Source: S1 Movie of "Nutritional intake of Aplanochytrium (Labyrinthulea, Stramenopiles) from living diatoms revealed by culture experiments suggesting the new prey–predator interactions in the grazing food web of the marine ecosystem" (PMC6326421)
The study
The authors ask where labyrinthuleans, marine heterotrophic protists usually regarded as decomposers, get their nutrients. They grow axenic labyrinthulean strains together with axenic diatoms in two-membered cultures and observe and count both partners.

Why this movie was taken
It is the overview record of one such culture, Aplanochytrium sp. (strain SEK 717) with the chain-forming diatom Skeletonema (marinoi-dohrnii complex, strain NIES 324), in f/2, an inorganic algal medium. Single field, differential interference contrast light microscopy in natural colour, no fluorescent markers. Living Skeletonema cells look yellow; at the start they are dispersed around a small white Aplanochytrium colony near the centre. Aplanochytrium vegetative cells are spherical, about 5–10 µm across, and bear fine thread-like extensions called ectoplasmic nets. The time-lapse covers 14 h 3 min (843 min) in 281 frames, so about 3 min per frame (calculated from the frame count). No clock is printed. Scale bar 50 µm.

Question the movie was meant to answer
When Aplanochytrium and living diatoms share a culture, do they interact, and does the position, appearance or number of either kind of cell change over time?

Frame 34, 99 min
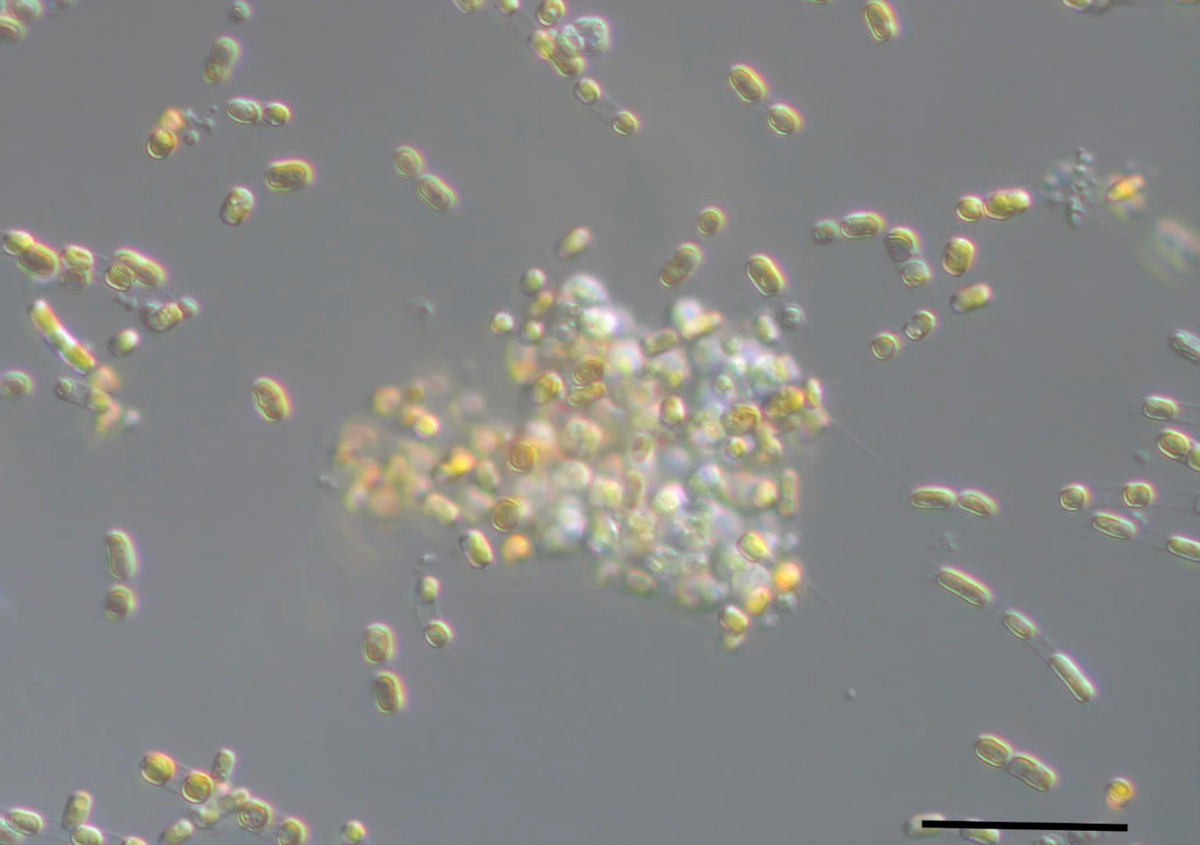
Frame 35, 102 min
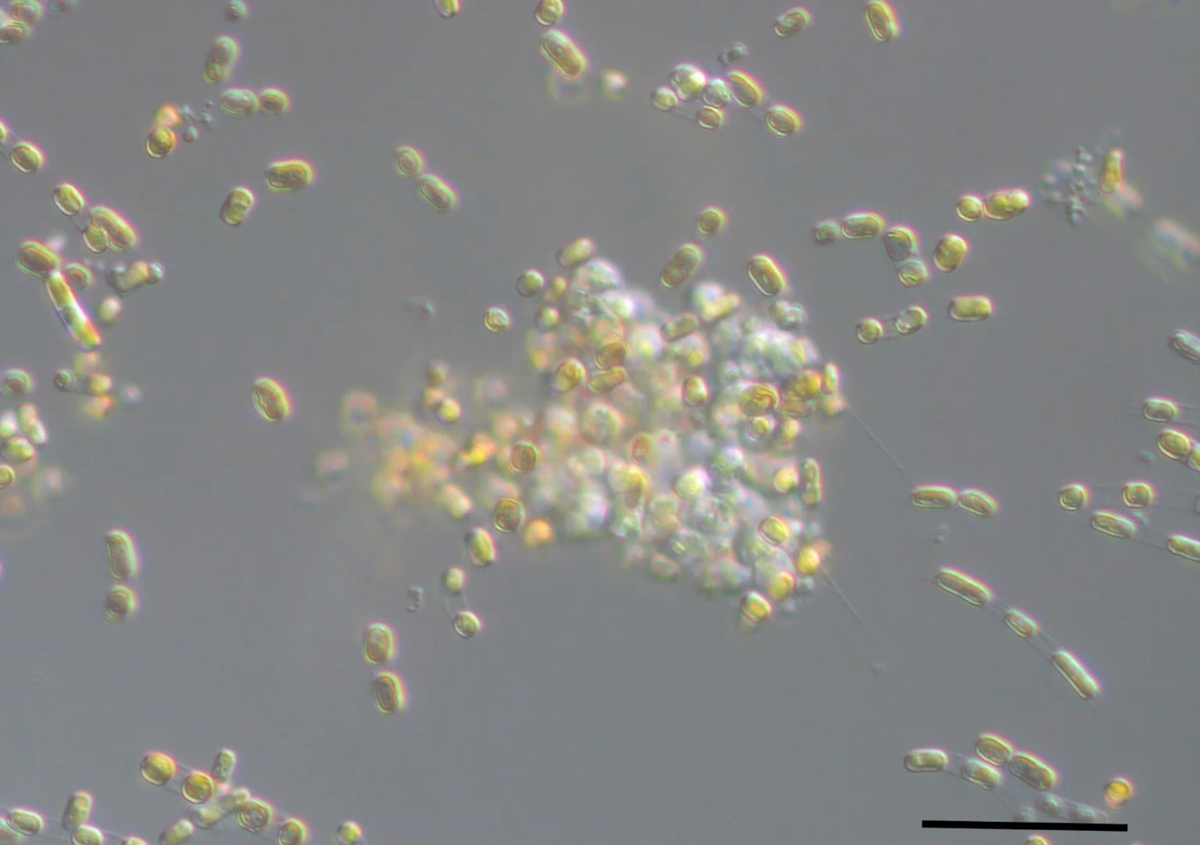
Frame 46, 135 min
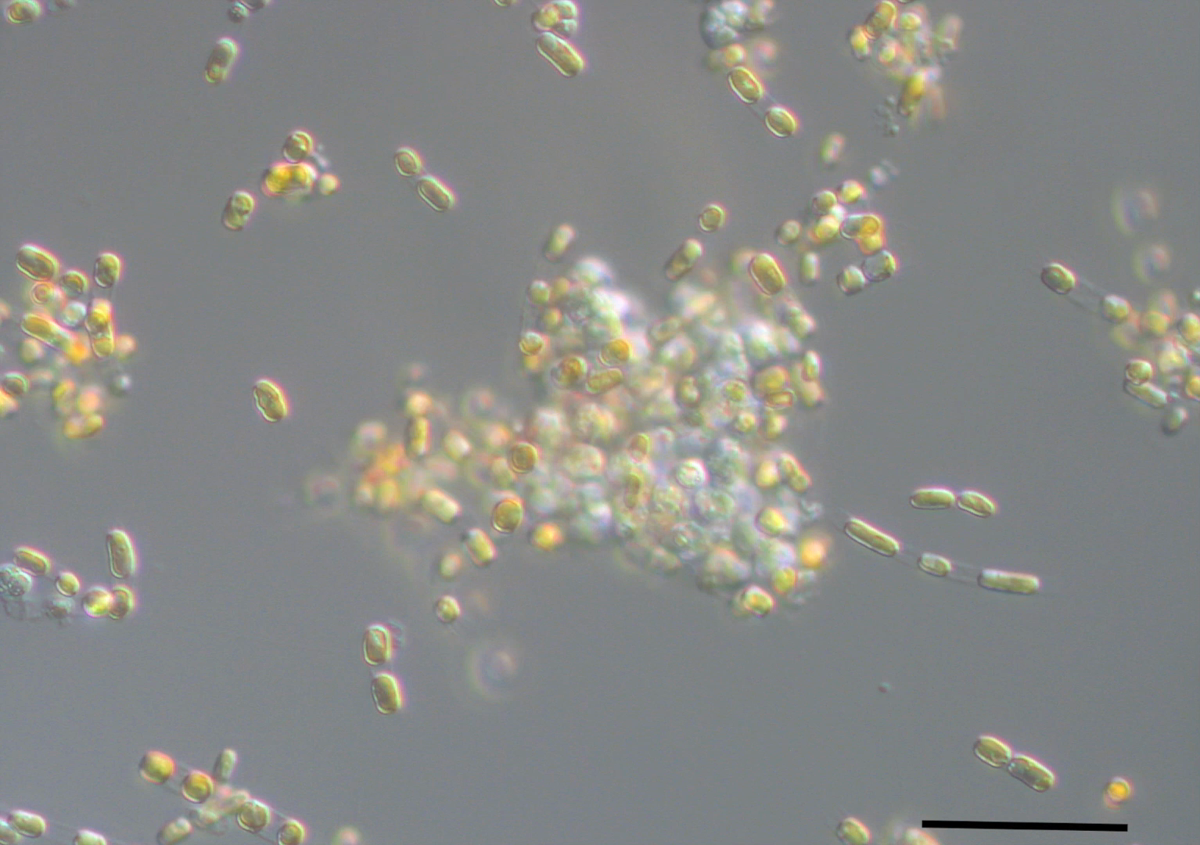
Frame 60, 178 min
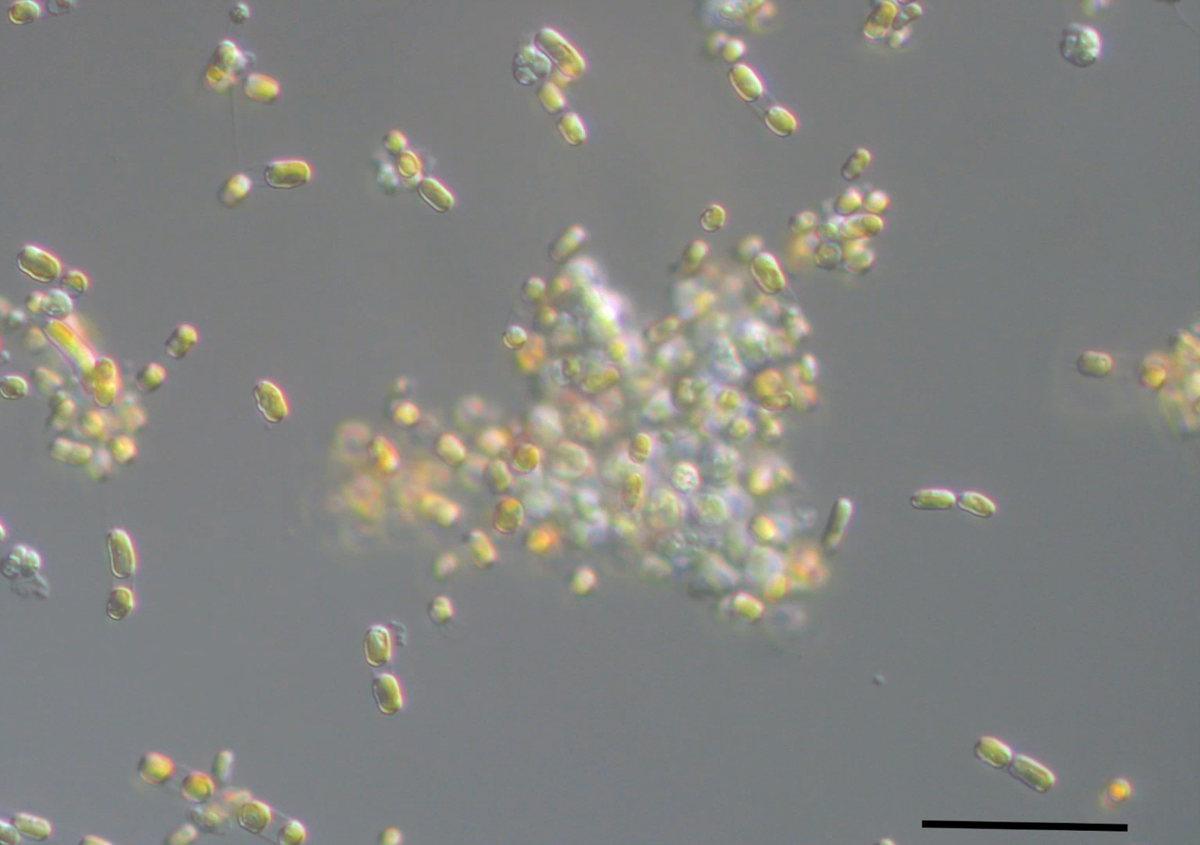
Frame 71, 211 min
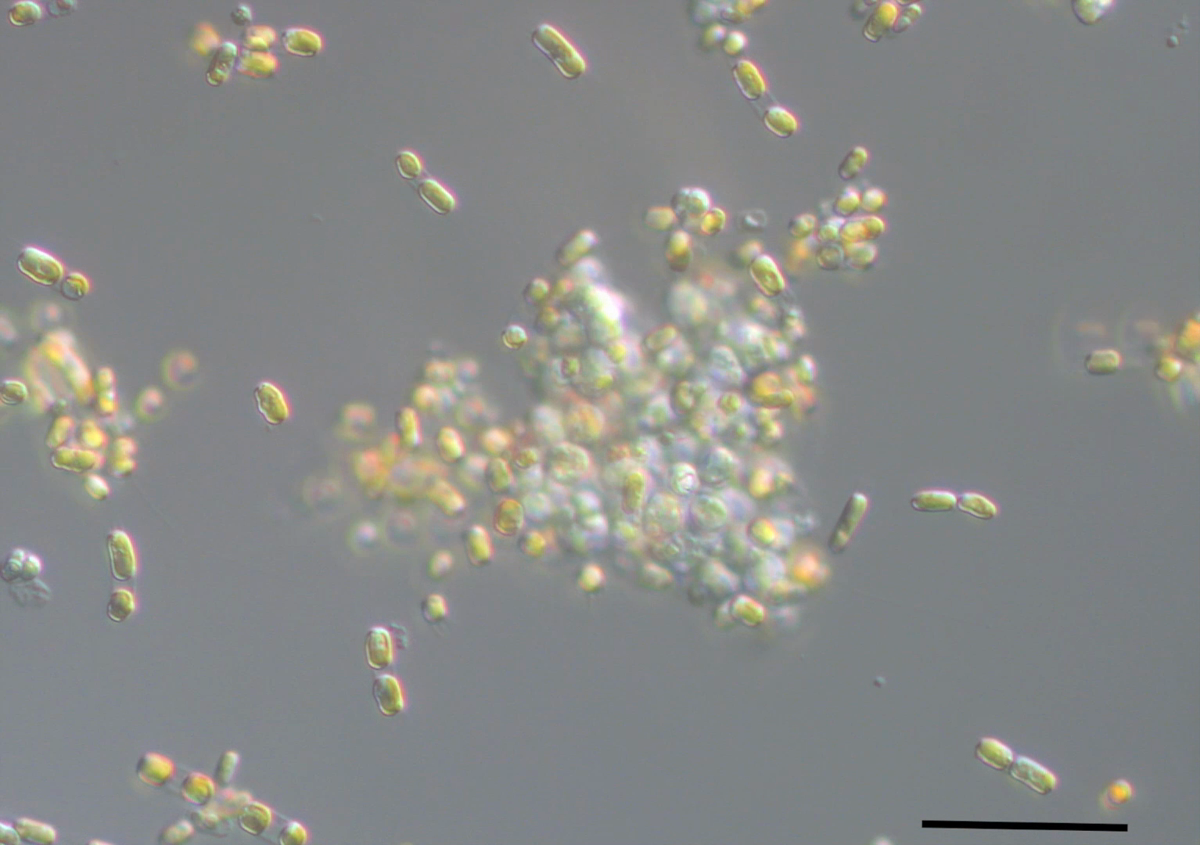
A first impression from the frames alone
Hours of latency after attachment, then collapse within minutes. Seen: a straight thread reaches this pair by 96 min, yet the outer cell empties only at about 295 to 301 min and the inner at 310 to 313. In contrast, two diatoms collapse within about 3 min of an Aplanochytrium cell or clump reaching them (446 to 449 and 470 to 473 min). Inference: attachment and killing are separate steps, with a slow or gated stage (wall breach, enzyme delivery, a predator feeding state) before a fast failure. The tether was not visible throughout, so it may have been rebuilt.

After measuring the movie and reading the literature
Net contact, hours of waiting, sudden diatom collapse
Some diatoms touched by a predatory protist's fine threads look healthy for hours and then empty within three minutes, as the paper already states; the pair chosen by the first reader is a poor example, because its early thread vanished and new ones came only minutes before it died.

The tests that would settle the mechanism, labelled nets and a membrane dye at finer time steps, cannot be run on this movie, and the diatom pair on which the finding rests came out against it.

Aplanochytrium feeds on diatoms through fine threads, the ectoplasmic net. The finding says a pair right of the colony was tethered at 96 min but emptied only near 300 min. The collapses are real: each cell loses its colour within one 3-min step, frames 99-100 and 104-105, while its neighbour stays intact. The long tether is not. The thread is visible at frames 33-36 only, and new strands cross the gap at about frames 88-96, 10-35 min before the first collapse. This fits the reader's own refuting condition. A thread too thin to resolve is possible; my automatic score failed its control here.

I followed eight collapses, chosen by visibility. Six had an early thread and survived at least about an hour, but long, nearly continuous visible contact up to collapse occurred in only two. The upper-left lower cell carried threads for at least 250 min (77 of 84 frames from 120 to 203 above blank) and emptied at frame 203-204 before predator bodies reached it. The lower-right outer cell had a strand from another clump for about 145 min, with a gap. In the upper-left upper cell, as in the right pair, the first thread was lost and another appeared minutes before collapse. One diatom emptied 3-6 min after a predator body touched it; the reader's other fast case had been linked by a thread over an hour earlier.

Thickening of the strand preceded two of eight collapses by score. It is not a sufficient or general sign: an earlier rise on the upper-left cell killed nothing, and two collapses showed no thick strand.

The paper already reports the core: 2-5 h after attachment the chloroplast shrinks in 1-3 min, with net enlargement and collapse in Fig 3, net capture in Fig 2 and penetration by SEM in Fig 5. S3 Movie is a crop of this one, so there is no independent repeat. What is left is small: touches that withdrew without killing in three diatoms and one rapid kill. Seen are threads, delays and collapses in one culture. Whether delay is a slow step at one contact or a wait for an effective strand is unresolved.

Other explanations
1) No true latency: the effective strand arrives only minutes before collapse and earlier touches are ineffective (the finding's own refuter). For: right pair (2 cells) and upper-left upper cell; a new strand path at frames 195-203 on the upper-left lower cell. Against: lower-right outer cell, whose killing-side strand was present about 145 min, though with a gap. About 0.8 for the right pair, about 0.5 overall.
2) Threads persist but become too thin or out of focus to see. For: the right-pair score missed a thread visible by eye. Against: sampled frames in focus over 50 frames. About 0.2 for the right pair.
3) Thickening of the strand is the trigger. For: upper-left lower and lower-right outer, 2 of 8 by score, and the right pair by eye. Against: a rise to 1.75 in frames 120-146 without collapse, and no thick strand before the upper-left upper or lower-right inner collapses. About 0.4.
4) Predator state sets the time. No marker; untestable. About 0.2.
5) Spontaneous death or light damage. For: lower-right inner fell with no new thread evident. Against: a clump lay against its dead partner; most other collapses came with a net or predator present. About 0.05.
6) Focus or splice artefact. Against: a neighbour in the same frame stays intact. Under 0.03.

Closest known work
PMC6326421 (source, opened): same movie and statement of a 2-5 h delay then 1-3 min collapse; identical core, no single-contact distribution. PMC13685785 (ISME Commun 2026, opened by search words only): aggregate formation, then content contraction, then growth; no per-contact latency in the passage returned. PMC11893160 and PMC11358034 (vampyrellid amoebae, listing abstracts only, not opened): wall dissolution then content extraction, by another lineage. Iwata and Honda 2018: seen only as cited. Left as new: touches that withdraw without killing (3 diatoms) and one 3-6 min kill.

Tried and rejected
Thickening as the general trigger: narrowed after an earlier rise without collapse and two collapses without a thick strand. Automatic score on the right pair: failed its positive control. First upper-left boxes missed the cell. One scoring run did not finish. S5 single contacts unreadable. S3 as a repeat: same footage. Not run: an unbiased count over all diatoms, since most contacts are hidden inside the clump.

